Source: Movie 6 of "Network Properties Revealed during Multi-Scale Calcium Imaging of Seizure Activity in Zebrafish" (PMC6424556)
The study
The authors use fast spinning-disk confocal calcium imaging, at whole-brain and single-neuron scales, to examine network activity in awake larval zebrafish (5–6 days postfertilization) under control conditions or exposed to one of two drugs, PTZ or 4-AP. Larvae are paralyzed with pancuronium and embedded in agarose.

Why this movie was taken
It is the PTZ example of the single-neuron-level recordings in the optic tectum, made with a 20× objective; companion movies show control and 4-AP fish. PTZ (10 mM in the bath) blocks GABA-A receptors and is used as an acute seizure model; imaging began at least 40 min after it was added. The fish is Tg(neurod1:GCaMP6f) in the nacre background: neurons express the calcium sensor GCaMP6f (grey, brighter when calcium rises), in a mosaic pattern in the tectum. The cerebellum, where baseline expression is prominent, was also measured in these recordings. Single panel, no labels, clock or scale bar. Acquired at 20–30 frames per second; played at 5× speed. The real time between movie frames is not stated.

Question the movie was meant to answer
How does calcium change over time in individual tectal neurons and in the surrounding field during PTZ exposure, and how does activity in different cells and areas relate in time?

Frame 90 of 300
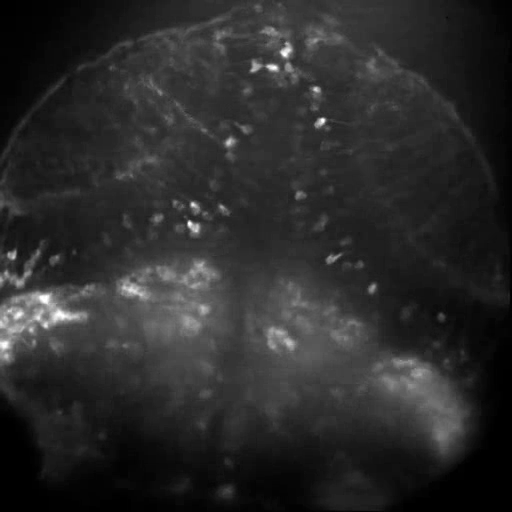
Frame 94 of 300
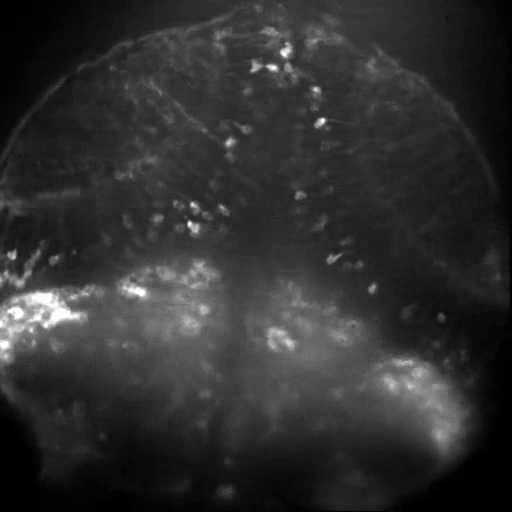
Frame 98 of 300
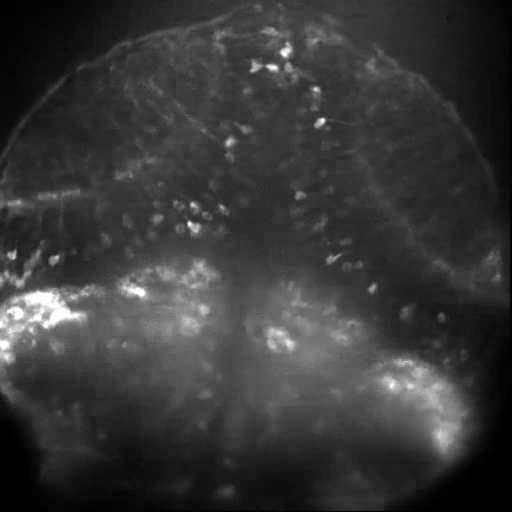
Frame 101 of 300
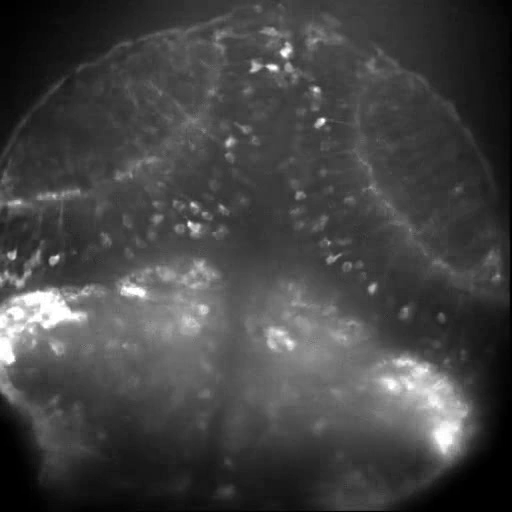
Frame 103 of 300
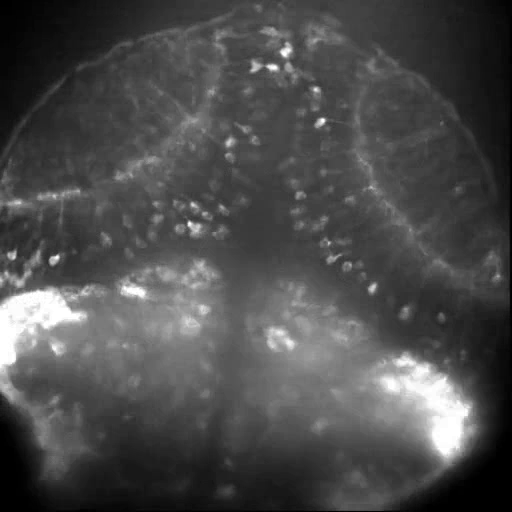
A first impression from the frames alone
Deep tectal recruitment starts beside the cerebellum, after the cerebellum rises, and extends rostrally. The lateral cerebellum steps up at about 86-92. The deep band then appears at the caudolateral edge of both lobes (94-98), and its rostral parts fill later (99-103). The background predicts no direction. Established knowledge includes cerebellar output to the midbrain through eurydendroid cells. A cerebellum-to-tectum or hindbrain-to-tectum route for the second phase is my inference, since sparse tectal cells had already risen first at 82-88. A recurrent wave or a graded common input are alternatives.

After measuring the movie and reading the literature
Deep midbrain layer fires rear-first in one seizure
In one of three drug-induced seizures that could be examined in zebrafish larvae, the deepest layer of the visual midbrain lit up first at its rear outer edge, after the cerebellum had begun to rise, and then farther forward: smoothly on the right side, in two blocks on the left; in the other two, seen at lower power in another recording, the midbrain filled front or middle first.

The claim is narrow: in one PTZ discharge, both tectal lobes begin at the caudolateral edge of the deep neuropil, and activity then spreads smoothly forward in one of them. The only repeat test available, two discharges in Movie 3, shows caudal tectum last in four of four lobe-events, although that movie cannot resolve the deep band.

The cerebellum is bright and close, so its glow could fake an early edge. I therefore subtracted tissue flanking the band. On the right, half-rise runs from frame 94.4 at the caudolateral edge to 100.5 rostrally, and the order holds across band widths, flanks and thresholds and without the caudal third; high-pass filtering agrees. On the left, the caudal third rises near 96 and the rest at 99-101 with no order. The decline is not ordered along either band as a passing wave would be, and cell bodies show no significant gradient. Compression holds about half of tectal blocks still at several frames from 88 to 94, so the earliest times are soft.

The cerebellum's first rise precedes the band: five of eight lateral sites, but one of eight medial sites, had risen by frame 90. Yet a left tectal arbor rose earlier still, and the larger second cerebellar step follows the tectum. 'Cerebellum first' holds for one phase only.

The cause is untested. Cerebellar output axons cover the deepest tectal neuropil, lateral cells reaching caudal tectum and medial cells rostral tectum (PMC3612595), so the place and order suit a cerebellar route. But the delay, about one second if playback is 30 frames per second, is far longer than conduction, and a shared hindbrain source or local tectal recruitment from a variable seed fits as well. Silencing cerebellar output and timing many discharges at full rate would decide; neither is possible here.

The source paper reports neuropil before cerebellum over 30 events (Fig. 4), by steepest slope of a smoothed trace. By steepest slope this movie gives the same order, so much of the conflict lies in what is called onset, a point its reviewers raised. The paper treats neuropil as one region and gives no direction inside it. A caudo-rostral ictal wave at brain scale is already described (PMC9139036). What is left is the deep-layer, caudolateral start in one seizure: real-looking, but not shown to be a rule.

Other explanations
1. Shared caudal drive (hindbrain, tegmentum, torus semicircularis) with unequal delays. For: hindbrain and medial regions also begin rising about 85, though that may be scatter; brain-scale caudo-rostral ictal waves are stated in PMC9139036. Against: no source resolved; Movie 3 order. About 0.3.
2. Local recurrent recruitment in the tectum, with a seed that varies between discharges. For: Movie 3 discharges start in tectal patches on one side; a left tectal arbor rises first here. Against: both lobes start caudolaterally within about 2 frames here, which suggests a bilateral trigger. About 0.3.
3. Scattered cerebellar light. It does bias raw timing near the cerebellum, but the right gradient survives either flank alone. About 0.03.
4. Codec holding. It softens times before 95; the right rostral 8 bins, at 98.6-100.5, keep their order. About 0.05 for the whole effect.
5. Curvature, so that parts of the band lie at different depths. Not testable in one plane. About 0.07.

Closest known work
Nearest opened: PMC9139036 (passages). It states that PTZ ictal activity spans the brain from most caudal to more rostral regions, a 'caudo-rostral ictal wave', citing de Vito 2022 (not found in search, not opened). Same: drug, species, direction. Left as new: a caudolateral start within the deep tectal layer, in one discharge.
PMC6424556 (source, opened): same fish line and drug; opposite regional order by steepest slope; no direction inside the tectum.
PMC3612595 (passages): cerebellar axons to the deepest tectal neuropil with lateral-caudal, medial-rostral topography. Same layer and map; anatomy only, no seizures.
PMC6124808 (passages): modelled connectivity in PTZ seizures; no order inside the tectum in the passages read.
PMC5465210 (passages): regional wide-field PTZ calcium; no order inside the tectum in the passages read.

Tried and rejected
Raw band timing near the cerebellum: biased early by scattered light. Somatic gradient: not significant. Smooth spread on the left: not supported. Ordered decline along the band: absent. Strict lateral-to-medial cerebellar order: has exceptions. Movie 3 was first read upside down and redone with hindbrain at the top; a small earlier event there gave no usable times. A check failed on a typing error and was redone as a check.

